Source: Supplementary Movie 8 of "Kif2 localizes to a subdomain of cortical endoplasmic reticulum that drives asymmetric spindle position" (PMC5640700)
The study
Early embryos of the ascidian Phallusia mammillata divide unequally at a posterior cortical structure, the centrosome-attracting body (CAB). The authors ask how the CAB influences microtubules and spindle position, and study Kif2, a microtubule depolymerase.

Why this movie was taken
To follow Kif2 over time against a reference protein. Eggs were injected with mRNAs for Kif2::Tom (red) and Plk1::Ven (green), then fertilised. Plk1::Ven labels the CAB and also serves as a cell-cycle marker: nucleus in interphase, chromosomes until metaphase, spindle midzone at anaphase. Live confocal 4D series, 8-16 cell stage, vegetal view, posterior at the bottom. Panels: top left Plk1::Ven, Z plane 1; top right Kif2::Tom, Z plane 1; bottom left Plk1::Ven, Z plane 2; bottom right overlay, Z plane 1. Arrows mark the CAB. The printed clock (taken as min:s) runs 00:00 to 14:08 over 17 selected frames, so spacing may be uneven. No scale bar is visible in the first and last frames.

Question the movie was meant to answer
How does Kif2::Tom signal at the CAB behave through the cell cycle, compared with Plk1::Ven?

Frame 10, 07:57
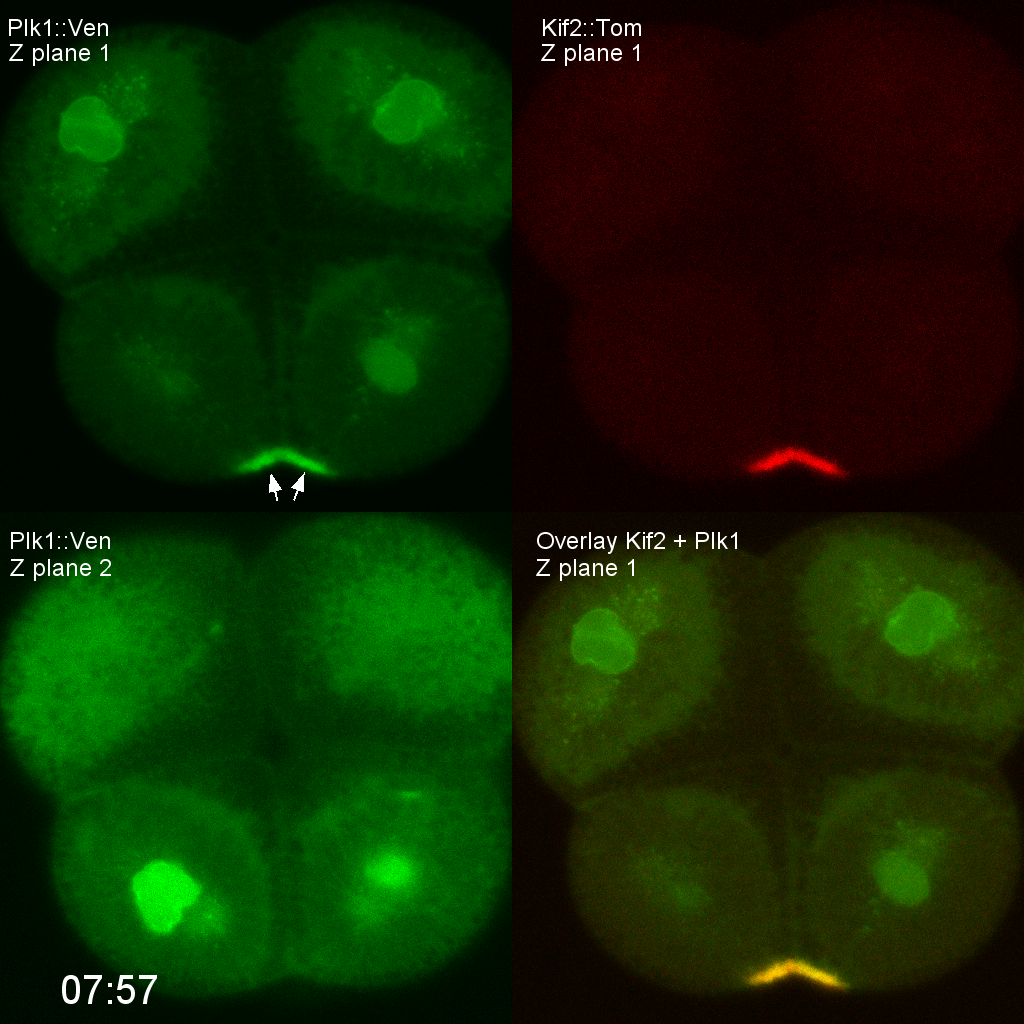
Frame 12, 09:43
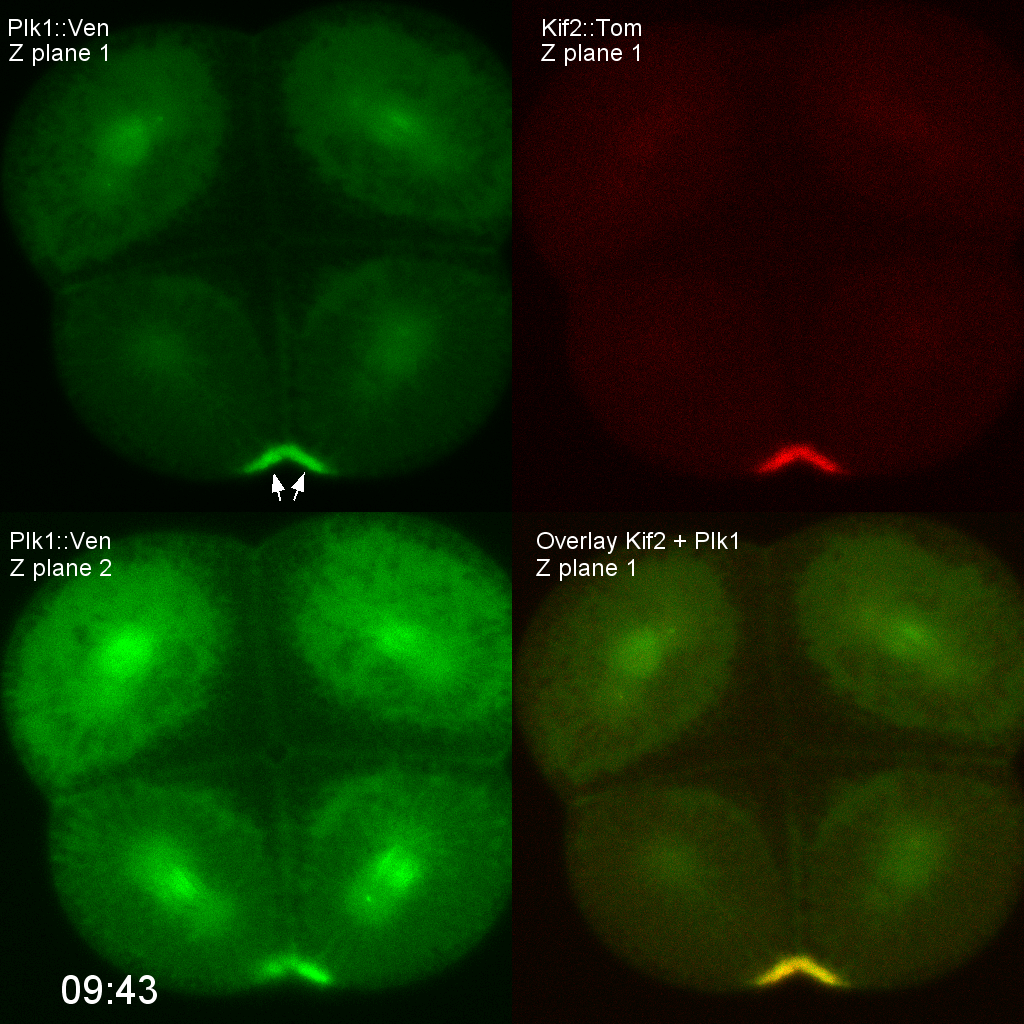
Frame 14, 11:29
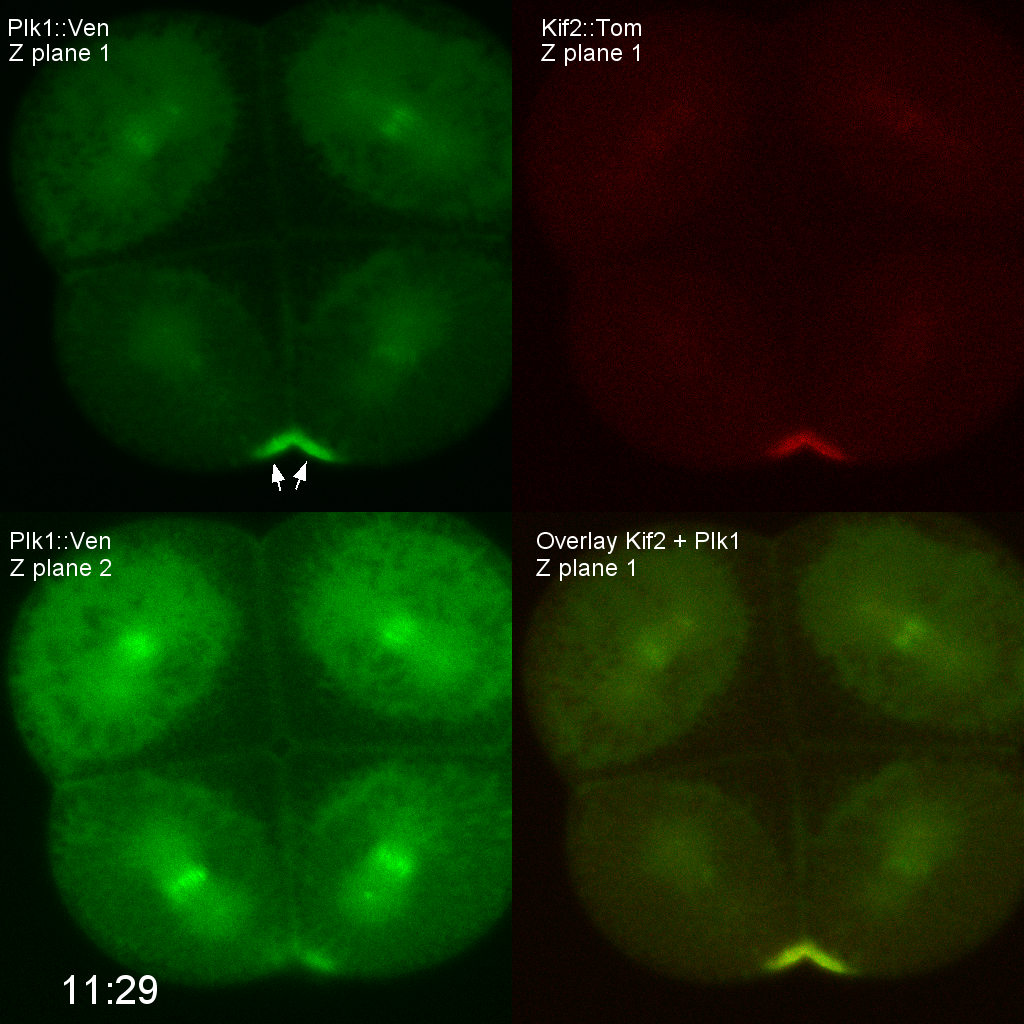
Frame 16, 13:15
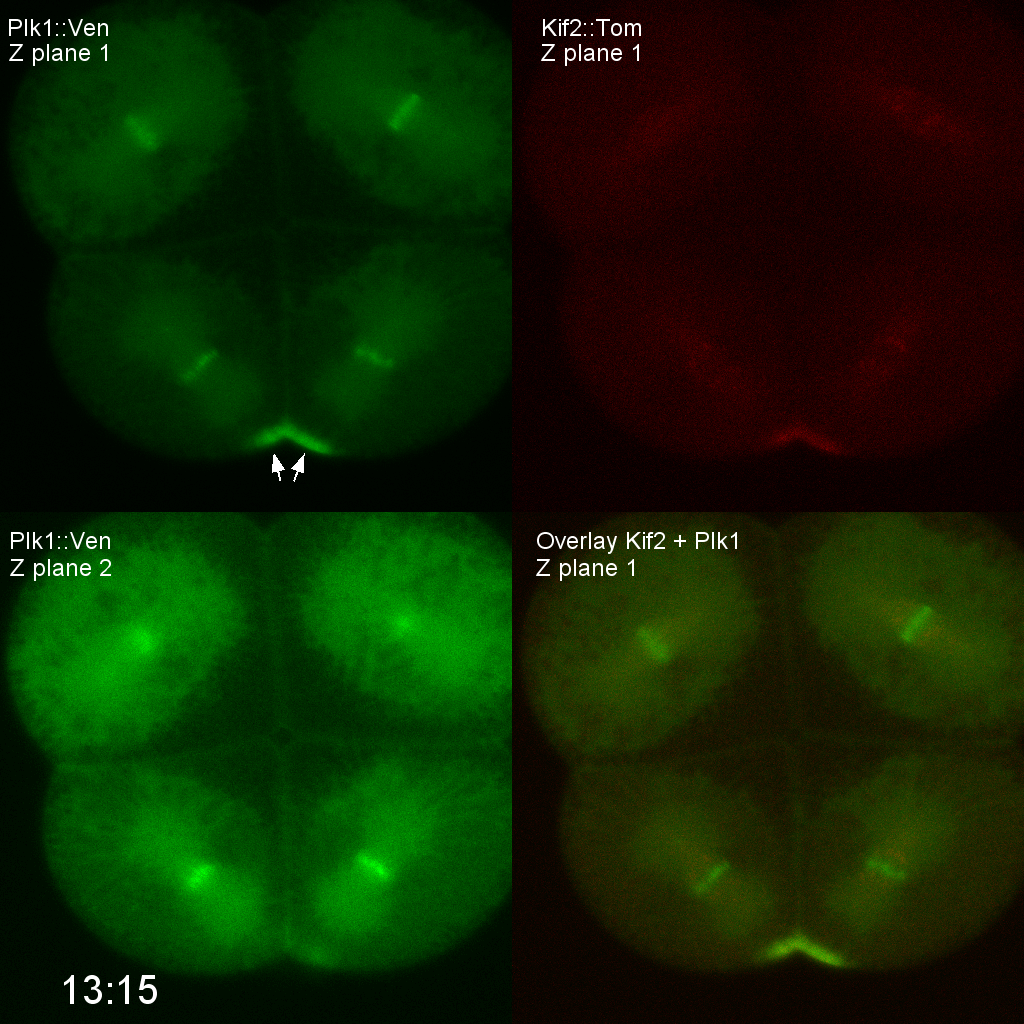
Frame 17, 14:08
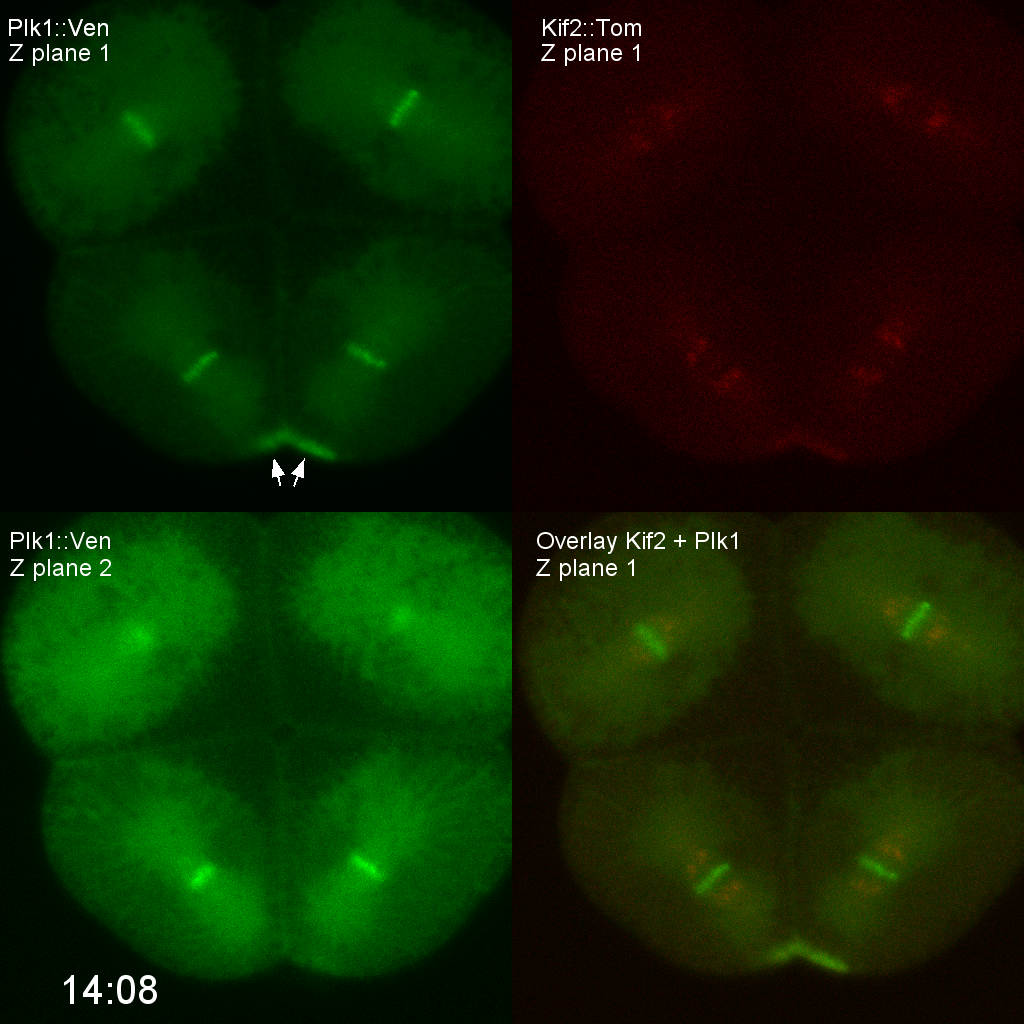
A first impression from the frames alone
Kif2 condenses into two granular clusters beside each midzone in late anaphase, even in CAB-free cells. Seen: a faint Kif2::Tom haze over the spindles from 09:43 becomes grainy at 13:15 and resolves at 14:08 into separate grains on both sides of the Plk1 bar, in A4.1 as well as B4.1 cells. The grains lie close to the midzone, where separated chromosomes would be, not out at the asters. The background describes Kif2 only at the CAB. Inference: Kif2 may bind anaphase chromosomes or kinetochores, or membrane gathering around them, possibly around individual chromosomes as in the karyomeres known from other early embryos. Its appearance as cortical Kif2 disappears suggests either a mitotic switch in binding partner or transfer between pools, but A4.1 cells show that the CAB is not a required source.

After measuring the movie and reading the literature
Kif2 gathers on separating chromosomes in anaphase
When chromosomes separate in an early sea-squirt embryo, the microtubule-shortening protein Kif2 gathers into two grainy groups beside the spindle middle; a figure in the source paper with labelled chromosomes shows that these groups lie on the chromosomes, though the paper does not comment on the timing.

Tests that could not be run come first. There is no kinetochore or ER marker with Kif2, no Tomato-alone control, no full Kif2 Z stack, and no endogenous Kif2 image that resolves anaphase chromosomes. The repeat in CAB-free cells came out against the claim: Movie 7 shows pairs in 0 of 2 A4.1 cells.

The observation itself is real. In Movie 8 Kif2::Tom forms two grainy groups flanking the Plk1 midzone in 4 of 4 cells at 14:08, and in 3 of 4 at 13:15. The brightest pixels rise relative to cytoplasm in 4 of 4 cells, as does the mean excess over the spindle. A small Plk1 bleed-through is possible, but it cannot produce grains where Plk1 has no peak. In Movie 7, with EB3 instead of Plk1, 2 of 2 B4.1 cells show separating pairs; the CAB-side signal climbs to about 105 and then fades.

The grains are very probably chromosomal. The source's Fig. 4c carries the missing test: one spindle with H2B::GFP, whose chromosomes look green in prometaphase and metaphase and yellow on both plates in anaphase. This is read by eye from a printed overlay. A membrane coat around chromosomes is not excluded but no rim is seen. Kinetochore attachment is the authors' statement, not something tested here.

One correction to the first reader: in 2 of 2 A4.1 cells a red peak already sits at the plate before separation. In B4.1 cells such a peak cannot be told from bleed-through.

Two A4.1 cells of one embryo show grains, so a CAB in the same cell was not needed there. Whether CAB Kif2 feeds the chromosomes is untested in this movie; the paper's photoconversion shows that some does in CAB cells.

Novelty is small. The paper says that Kif2 is on mitotic chromosomes and prints this anaphase pattern in Figs 3a and 4c without remark. The nearest outside paper opened, on worm KLP-7, places a kinesin-13 on mitotic kinetochores and meiotic anaphase chromosomes. What is left is the timing: tagged Kif2 becomes most distinct during anaphase, when human MCAK is degraded. Focus, compaction and overexpression remain possible contributors, and the cause is untested. A Kif2 Z stack with histone, kinetochore and ER markers, plus endogenous staining, would decide it.

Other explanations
1. ER or nuclear-envelope membrane wrapping chromosomes (karyomere-like), about 7%. For: Kif2 is on CAB cortical ER, where it is punctate; ER gathers on spindles; late timing. Against: red overlies H2B in Fig. 4c with no rim resolved. No ER marker was imaged with it, so it is not excluded.
2. Kinetochore-microtubule ends or spindle microtubules only, about 3%. For: spindle haze; before anaphase red overlaps EB3 in Movie 7, and red also peaks at poles there (centrosomal Kif2 or bleed-through). Against: Movie 7 B4.1 clusters are reddest where EB3 is not.
3. Plk1 bleed-through, noise or rescale as cause of the grains: under 1%.
4. Focus change as a contributor to the brightening, about 20%: single plane. Less likely as the whole cause, since it recurs in Movie 7 B4.1 cells and in the Fig. 4c spindle.
5. Chromosome compaction rather than recruitment: possible contributor; mean disc excess rose in 4 of 4 cells, against compaction alone, but focus affects this too.
6. Overexpression effect: not testable here; there is no Tomato-alone control.

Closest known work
PMC5640700 (source, opened) is nearest: same protein on chromosomes in text, same anaphase pattern in Figs 3a and 4c. Left unsaid: only the timing and the A4.1 cells.
PMC4500558 (opened): nearest outside paper. C. elegans KLP-7 is at kinetochores and centrosomes in mitotic embryos and stays on chromosomes in meiotic anaphase and telophase; no late gain in the passages read.
PMC12621997 (opened): KLP-7 drives anaphase A in worm embryos; cites kinetochore and pole localisation.
PMC3755979 (opened): fly KLP10A at poles and kinetochores.
PMC4102797 (opened): human MCAK is degraded from the metaphase-anaphase transition; differs from a signal that rises in anaphase.
PMC2652116 (abstract only): mouse MCAK not detected at centromeres in anaphase/telophase I; differs.
PMC8691831 (opened for Kif2): only cites the source.

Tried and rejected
First bar finder locked on panel text in A4.1L and, in frames 15-16, off target in B4.1R; discarded, redone with bounded boxes. Plk1 bleed-through as cause of the grains: rejected, but a small bleed of up to about 0.1 is allowed, which removes any B4.1 plate claim. My first draft said Movie 7 A4.1 cells repeat weakly and that no DNA marker existed: the first failed on recount (0 of 2 pairs) and the second was wrong (Fig. 4c). Sustained rise rejected: Movie 7 CAB-side signal peaks and then falls. The CAB-side cluster appears first in Movie 7; tilt or focus may explain it, so no asymmetry claim. No physical distances, as Movie 8 has no scale bar.

